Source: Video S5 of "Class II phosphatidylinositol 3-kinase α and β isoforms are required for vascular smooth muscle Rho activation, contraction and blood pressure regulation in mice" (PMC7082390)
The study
The authors use knockout mice and siRNA-treated cultured cells to test what two class II PI3-kinases, PI3K-C2α and PI3K-C2β, do in vascular smooth muscle signalling, contraction and blood pressure.

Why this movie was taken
It images RhoA activity in living human aortic smooth muscle cells (HASM) on laminin-coated glass. Cells carry a RhoA FRET sensor and are shown as pseudo-colour ratio images from a spinning-disk confocal microscope; the colour bar runs from blue (minimum ratio) to red (maximum), a higher ratio meaning more active RhoA. Left panel: control siRNA. Right panel: siRNAs against both C2α and C2β. Ionomycin (0.3 µM), a calcium ionophore, is added at 1 min according to the caption (the methods mention a 2 min baseline). Images were taken every 10 s for 10 min. The printed clock ends at 0.690 s, which does not fit this timing and appears mis-scaled. Scale bar 10 µm.

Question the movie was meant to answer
Does RhoA activity change after ionomycin, when and where in the cell, and does the response differ between the two siRNA conditions?

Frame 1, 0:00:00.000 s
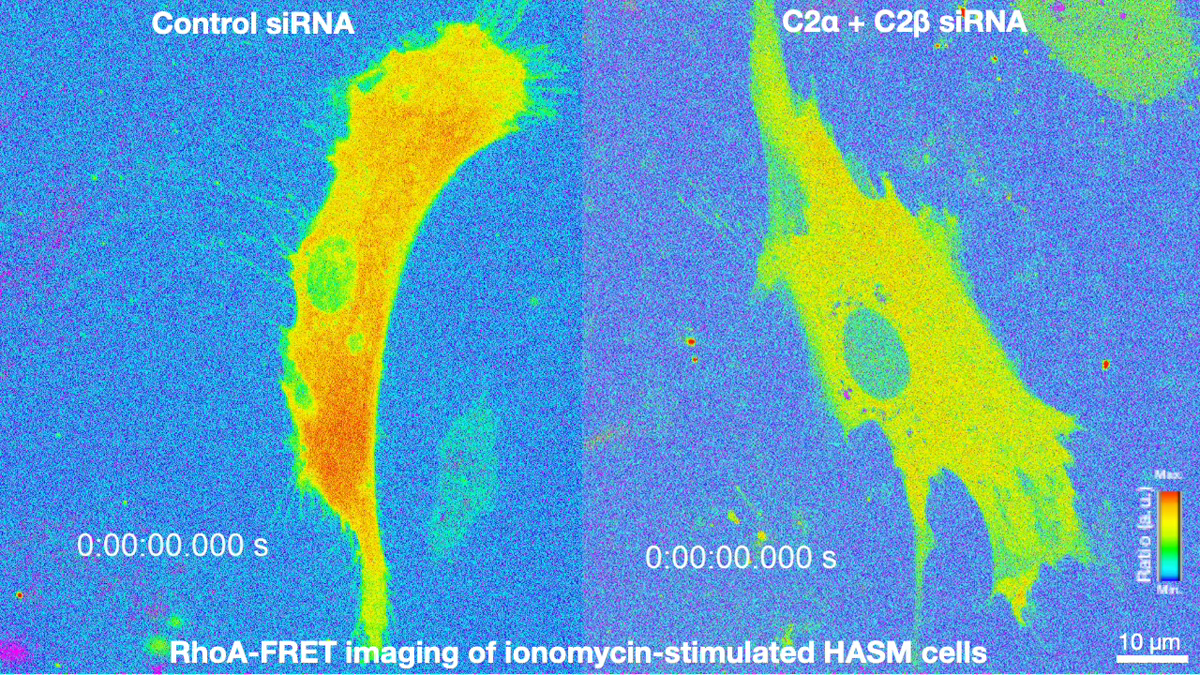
These are human aortic smooth muscle cells, whose contraction depends on phosphorylation of the myosin light chain. Calcium drives it through calmodulin and myosin light-chain kinase. Active, GTP-bound RhoA sustains it through Rho-kinase, which restrains myosin phosphatase. In vascular muscle, earlier work shows that a calcium rise can also activate RhoA itself, and class II PI3-kinases, which make 3-phosphoinositides largely on endosomal and plasma membranes, have been implicated in that link. Ionomycin will let calcium in without a receptor, so the test is whether RhoA still responds when both C2α and C2β are depleted.

Both cells should now be at rest, before ionomycin. The control cell is elongated and adherent, with fine processes along its margins that are probably retraction fibres or filopodia. Its sensor already reports considerable RhoA activity in the cytoplasm, highest in the cell body towards the narrow tail and lower at the thin edges and nucleus. The knockdown cell is spread and jagged, with a more even, intermediate cytoplasmic ratio and a low-ratio nucleus. Its lower baseline could reflect the knockdown, but one cell per condition cannot separate that from cell-to-cell variation. The low ratio at thin edges may partly come from weak signal mixing with background, so each cell's change from its own baseline will be the more informative measure.

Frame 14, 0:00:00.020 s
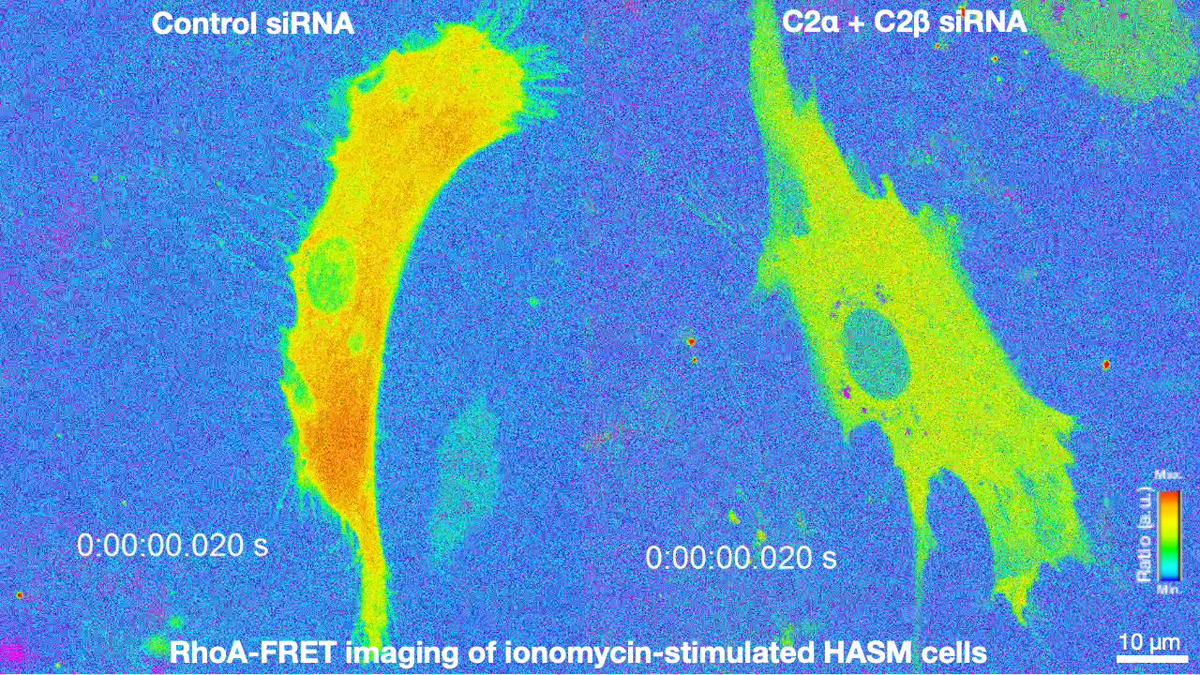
Both cells are most likely still in their resting state. If each 0.010 s step on the clock stands for one 10 s image, only about 20 s have passed and ionomycin has not yet been added. Neither cell rounds up or withdraws its processes, and the control cell's broad-end margin moves by no more than a few tenths of a micrometre, so no contraction can be claimed yet.

The sensor ratio drops once, between the first image and the next. It falls evenly through the knockdown cell's cytoplasm and more subtly in the control cell, which keeps its highest ratio in the body near the tail. Real RhoA inactivation, with GTP hydrolysis outpacing exchange, could lower the ratio. However, the cell beside the knockdown cell and the cell-free background in that panel drop in the same step, so an imaging change fits better than RhoA turnover.

The very first image is therefore a poor baseline for the knockdown cell. A calcium-driven RhoA response should be judged against the images that follow it, and this fall should not be read as RhoA being inhibited.

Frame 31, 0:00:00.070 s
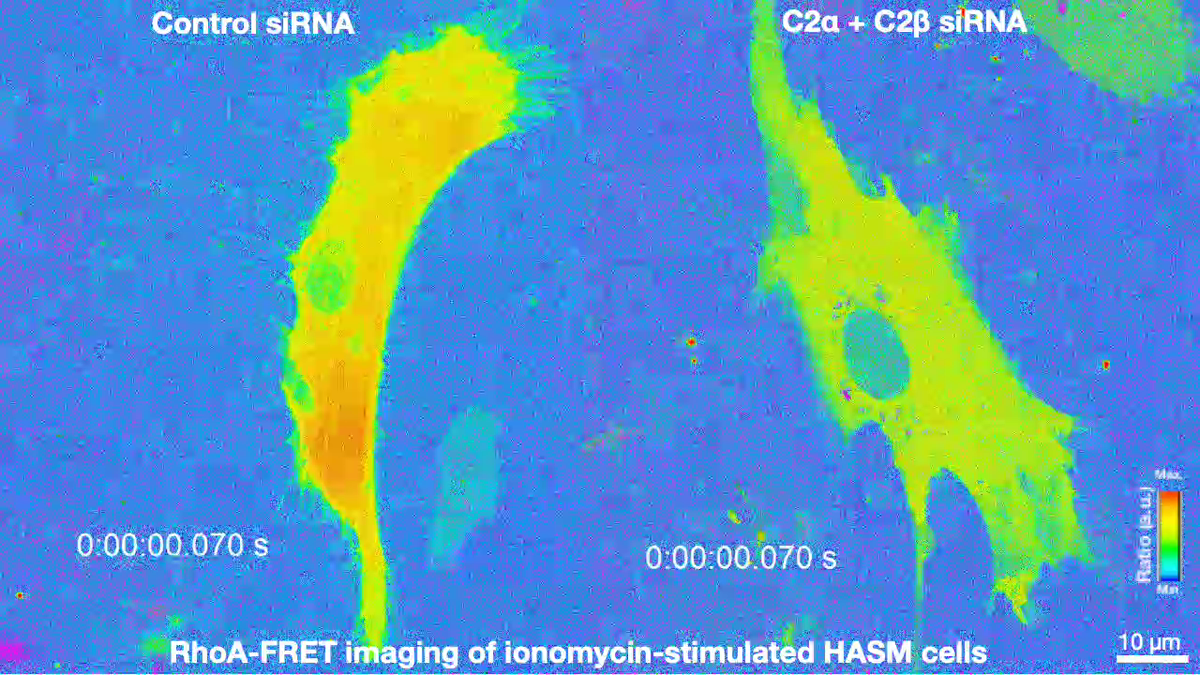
Neither cell has yet switched on a RhoA response. If each 0.010 s step on the clock is one 10 s image, this is about 70 s, roughly 10 s after ionomycin by the caption but still baseline by the methods.

The control cell keeps its gradient of RhoA activity, highest in the body near the tail, where the ratio is flat or slightly lower than before. The knockdown cell stays even and intermediate, with if anything a very slight rise, so the first drop has not continued.

The control cell is already pulling in slowly, however. The margin of its broad end retreats by nearly a micrometre over these 50 s while the fibres beyond it keep their reach, so myosin is probably drawing the cortex back against adhesions to laminin in the resting state. The side processes look fainter only because this frame is smoothed by compression. The knockdown cell holds its outline.

If ionomycin is already present, calcium has probably begun to rise, which this sensor cannot show. RhoA could lag, because exchange factors must be engaged and GTP-RhoA must accumulate. The two conditions cannot yet be distinguished by response.

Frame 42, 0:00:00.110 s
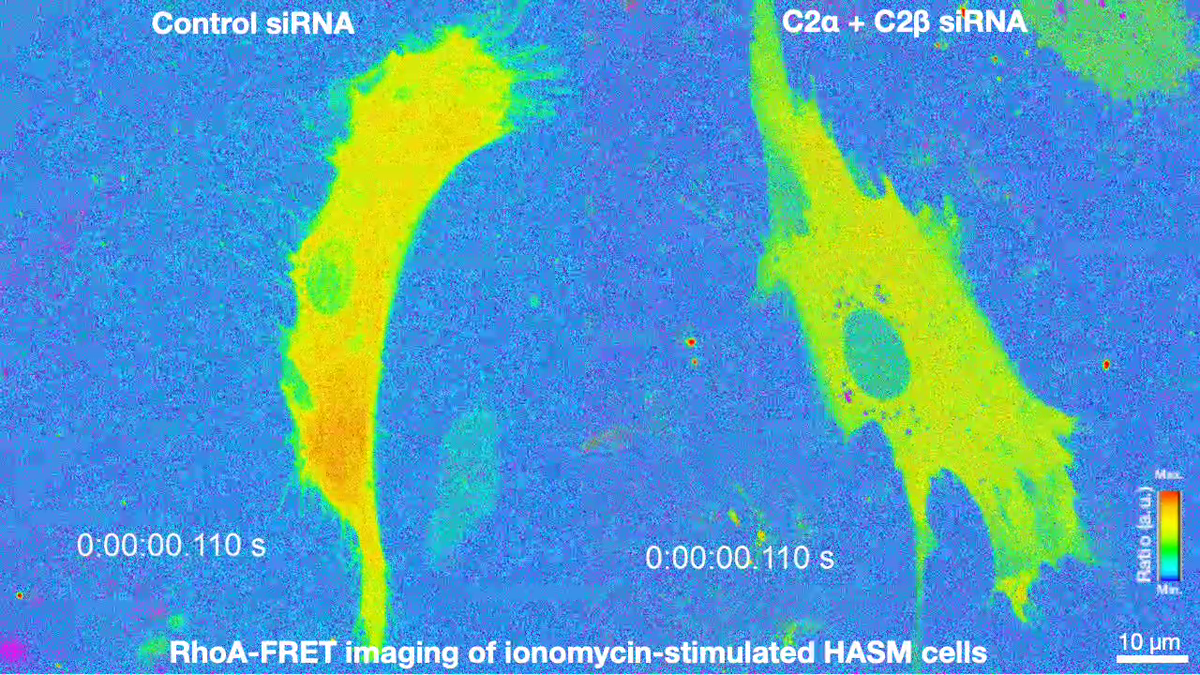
RhoA has not responded in either cell. If each 0.010 s clock step is one 10 s image, this is about 110 s: roughly 50 s after ionomycin by the caption, but about 10 s before it by the methods. The control cell's ratio falls, clearly in the broad end and less so near the tail, while the knockdown cell holds its even, intermediate level. The control fall arrives abruptly at one image with a compression refresh, and the nucleus and tail do not share it, so it is weak evidence that RhoA is being inactivated and shows how far this cell's signal can swing without a known stimulus.

The control cell goes on withdrawing its broad end slowly, by close to another micrometre, and the exposed fibres lengthen as it does. This creep, just under 1 µm per minute since the start, probably reflects resting myosin tension. Its side processes are distinct again, so they had not withdrawn.

If ionomycin is already present, calcium entry has not yet tipped the balance towards GTP-RhoA. If the methods' timing is right, this is the resting state. The flat knockdown signal cannot yet be read as a lost response, because the control has not risen either.

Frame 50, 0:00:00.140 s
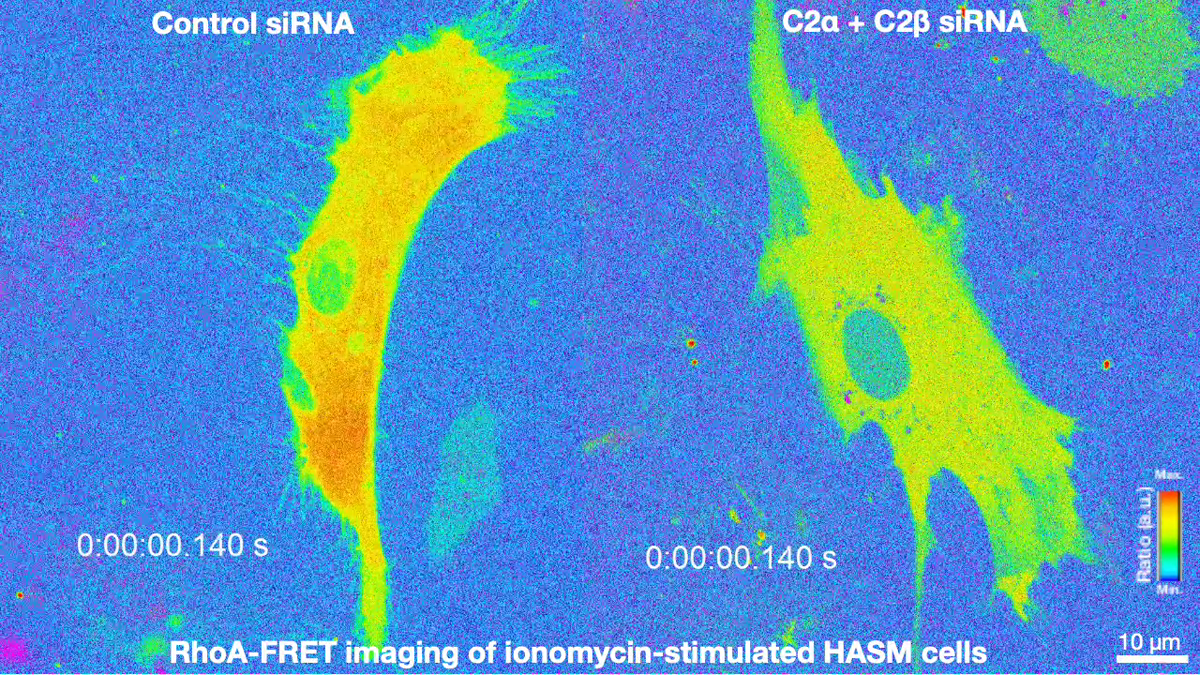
The control cell's RhoA signal recovers at the moment of stimulation but is not yet shown to be switching on. The movie marks ionomycin at clock 0.120 s, or about 120 s on the 10 s scaling. This supports the methods' 2 min baseline, so the earlier frames at 0.070 and 0.110 s were pre-stimulus.

At that image, the ratio steps up in the broad end and the body near the tail, undoing the preceding fall. It returns to about the level of the first image, not above it, and then eases. The nucleus and tail step down at the same image. Calcium entry could already be driving exchange factors to load RhoA with GTP, but so abrupt a change, in opposite directions in different parts of the cell, could equally be a focus or addition disturbance. The ratio must rise above every resting image before it counts as activation.

The knockdown cell keeps its even, intermediate ratio, with no matching step. The control cell's margin continues its slow retreat without visibly speeding up, so no ionomycin-driven contraction can be seen yet. The knockdown outline holds.

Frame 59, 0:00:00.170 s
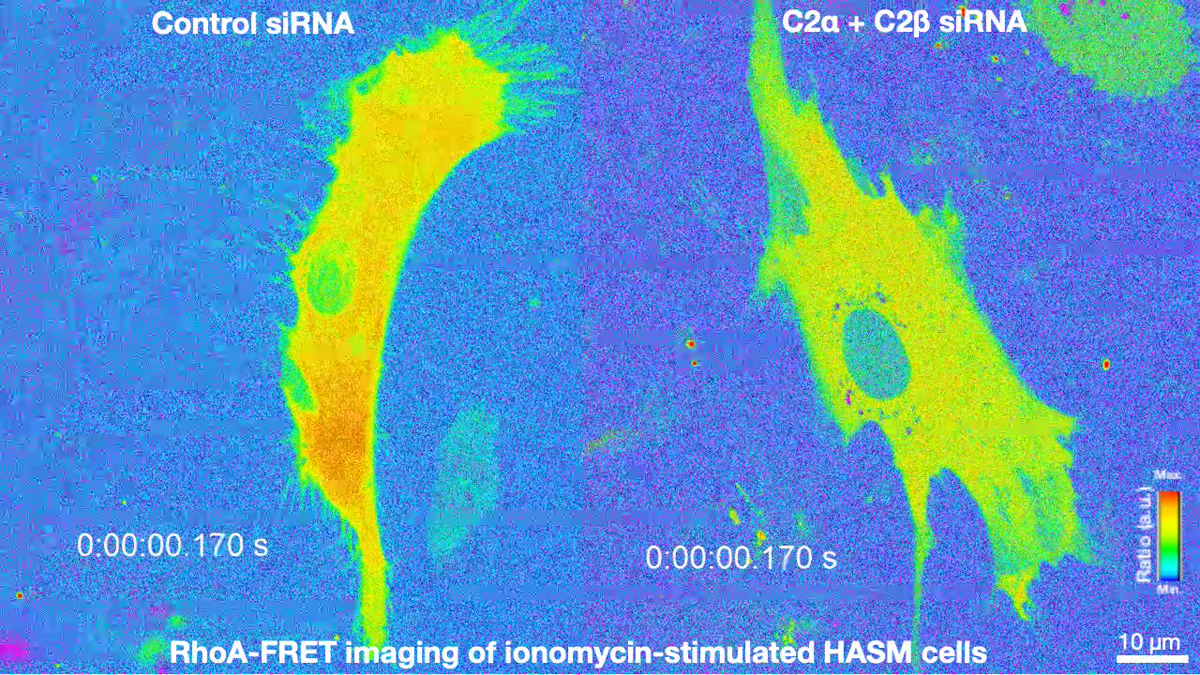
RhoA activity in the control cell is not building about 50 s after ionomycin, on the 10 s scaling. The ratio keeps the same pattern, highest in the body near the tail, holds fairly level for most of the interval and drops in the broad end in the last image. That dip comes with a compression change and stays within the swings seen before the stimulus, so it is not good evidence of inactivation. GTP loading and hydrolysis may be nearly balanced, and the step at addition has not grown.

The knockdown cell keeps its even, intermediate ratio and edges up very slightly, as it was already doing before ionomycin, so there is no response to separate the two conditions.

The control cell's broad-end margin continues to creep inward, by under half a micrometre in about 30 s. That is its resting pace, so calcium has not visibly added to the pull, although myosin tension could rise against adhesions to laminin without a change in shape. The knockdown cell holds its outline.

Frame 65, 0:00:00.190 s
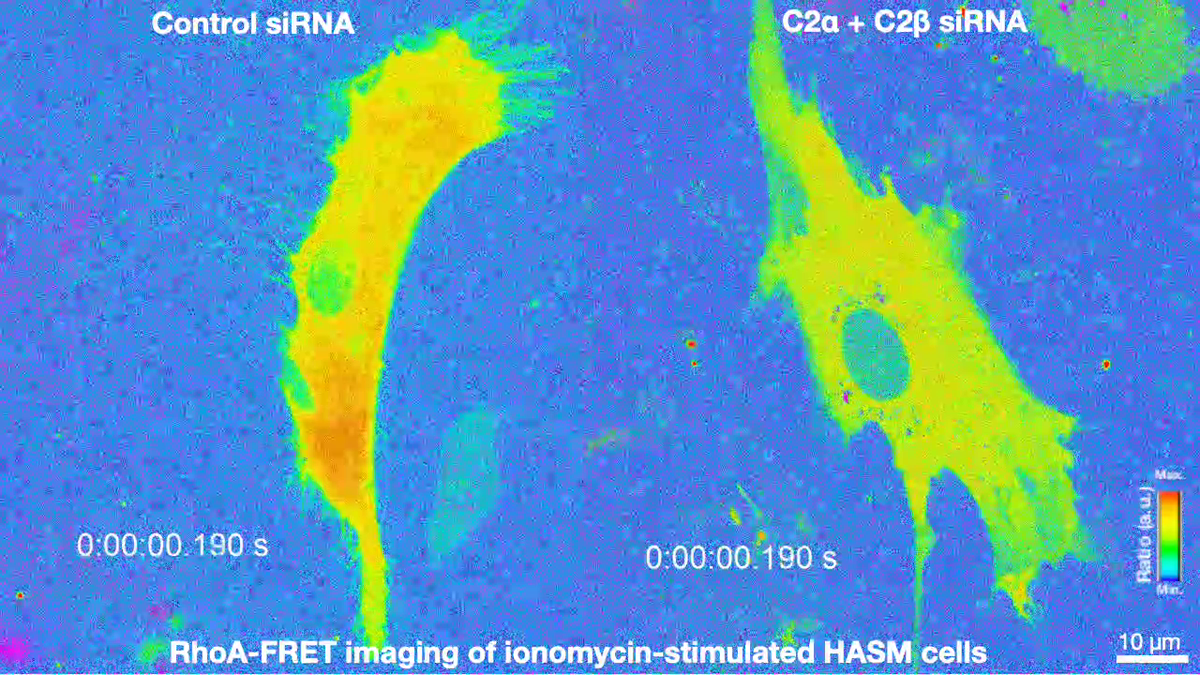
RhoA activity in the control cell edges upward late in this interval, about 70 s after ionomycin on the 10 s scaling. After holding level, the ratio rises most clearly in the broad end, where a patch of higher ratio appears, while the body near the tail, already the most active region, stays high. GTP loading may be starting to outpace hydrolysis, perhaps through locally engaged exchange factors. However, the level only regains part of the last dip and lies within the range of the resting images, so it is not yet evidence of a response to calcium.

The knockdown cell shows at most a faint, even rise, in line with its slow upward drift since before ionomycin, and keeps its intermediate ratio. The gap between conditions is therefore not clearly wider, and one cell of each could not settle it.

The control cell's margin still creeps inward at its resting pace, by a few tenths of a micrometre. Any extra myosin activation by calcium is not yet visible as faster contraction.

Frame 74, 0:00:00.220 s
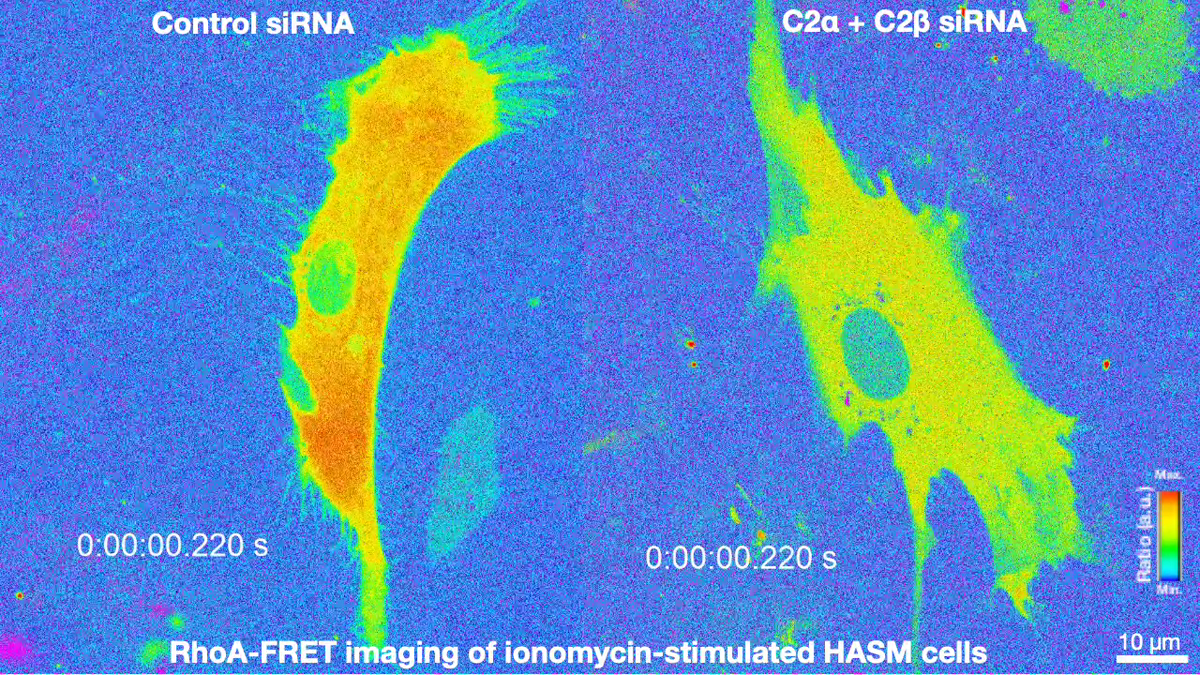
RhoA activity in the control cell now rises above anything seen at rest, about 100 s after ionomycin on the 10 s scaling. The ratio climbs in the broad end and the body near the tail, and the increase spreads along the cytoplasm joining them. Part of the step at clock 0.200 s only undoes the preceding dip and comes with a compression refresh, but the broad end then keeps climbing past its resting maximum, so a real gain in GTP-RhoA is the better reading. Calcium has probably raised exchange-factor activity above GTP hydrolysis.

The nucleus and thin tail do the reverse: their ratio begins to fall as the cytoplasm between them rises. RhoA could be less active in the tail, or these weak or thin regions could be losing sensor signal to background.

The knockdown cell shows no comparable step, so the gap has widened, as expected if C2α and C2β help couple calcium to RhoA. A late response remains possible. The control cell's broad-end margin retreats by about half a micrometre and its fine processes stay extended, so contraction has sped up little, if at all.

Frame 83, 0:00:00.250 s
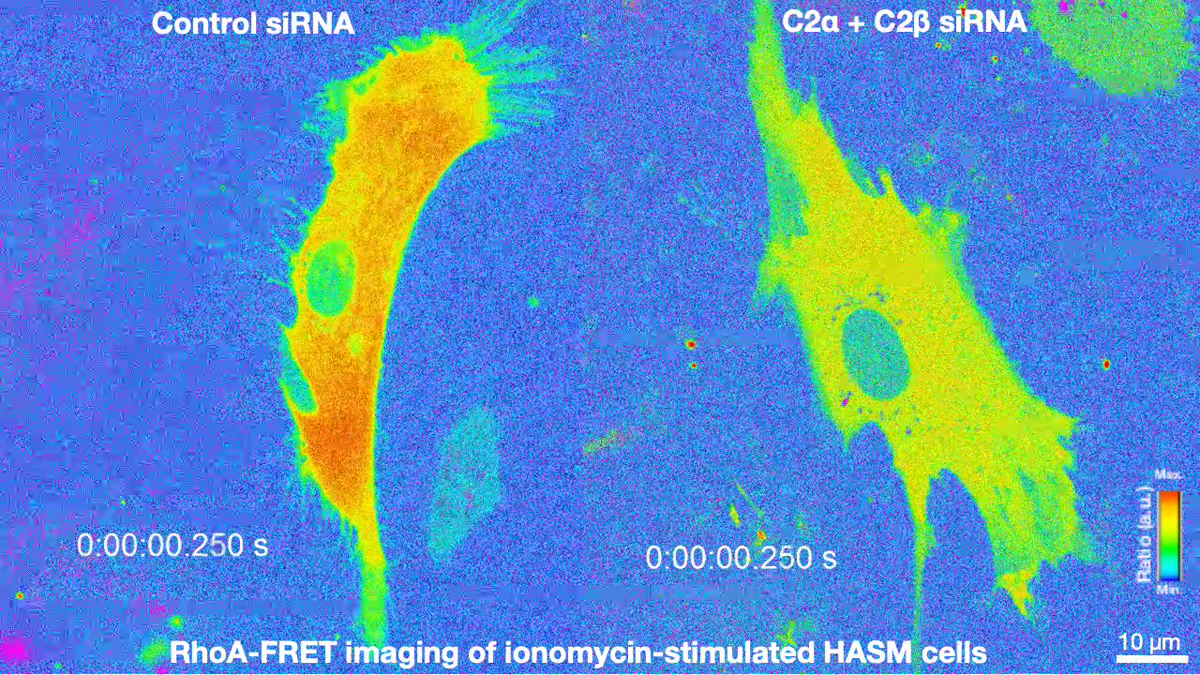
RhoA activity in the control cell stays raised and still climbs about 130 s after ionomycin, on the 10 s scaling. The high-ratio zone of the broad end widens and the body near the tail strengthens a little, so GTP loading has kept ahead of hydrolysis since the earlier rise. The nucleus and especially the tail fall further over the same images, so the change is not a uniform shift in the ratio. Whether RhoA is being inactivated in the tail or its weak signal is yielding to background is unclear.

The control cell is also starting to contract faster. Its broad-end margin draws in by about a micrometre in 30 s, roughly twice its resting pace, while the anchored fibres beyond it hold. Myosin is probably gaining force as active RhoA accumulates, although calcium-driven light-chain kinase could contribute. The side processes fade and reappear with compression, so they have not retracted.

The knockdown cell holds an even, intermediate level and its outline. This continues to fit C2α and C2β helping couple calcium to RhoA, within the limit of one cell each.

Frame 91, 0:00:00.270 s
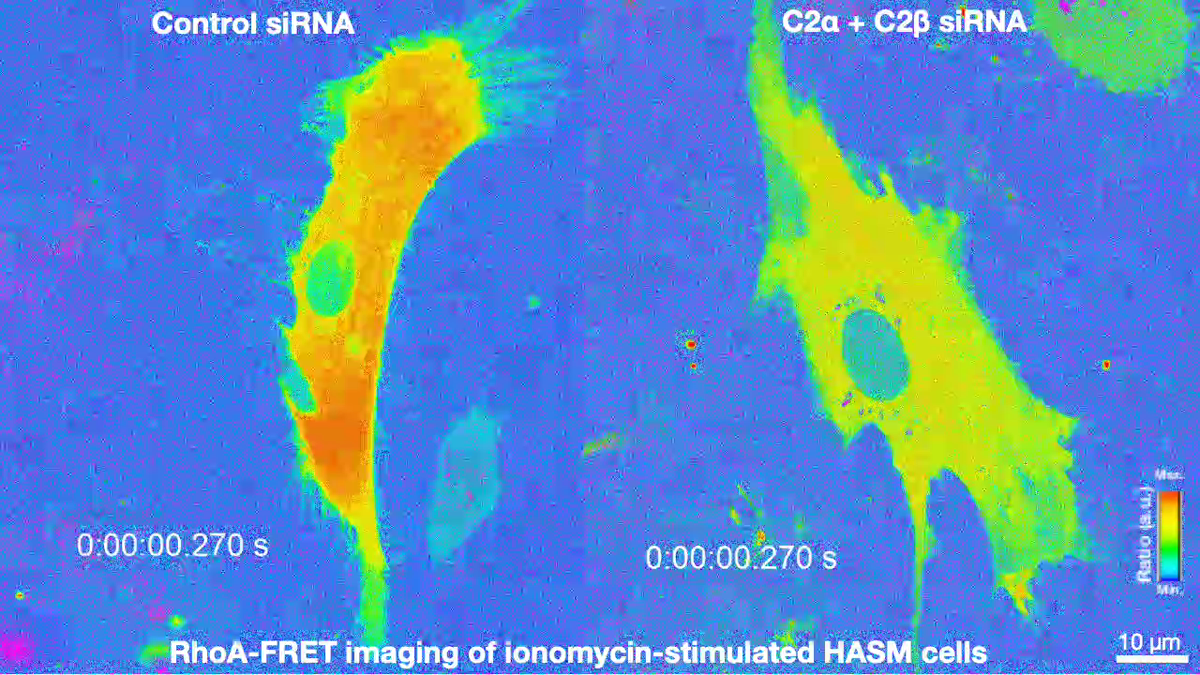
The control cell now contracts at several times its resting pace, about 150 s after ionomycin on the 10 s scaling. The margin of its broad end draws inward with each new image, by about 1.5 µm in 20-30 s, or roughly 3 µm per minute against just under 1 µm per minute before ionomycin. The fibres beyond it keep their outer tips anchored and so have longer exposed shafts. Nearby debris and the knockdown outline do not shift, so this is not drift. Myosin is probably pulling the cortex inward against adhesions to laminin that still hold. Calcium-driven light-chain kinase and RhoA restraint of myosin phosphatase could both contribute, and the movie cannot separate them.

RhoA activity reaches its highest level so far in the broad end and the joining cytoplasm and then levels, so GTP loading is near balance with hydrolysis. The surge in contraction therefore coincides with the end of the RhoA rise.

The knockdown cell holds its shape. Its ratio rises slightly and diffusely, starting before this interval's compression smoothing, which continues its slow climb from before ionomycin. Fast contraction and the early RhoA rise are therefore both confined to the control cell.

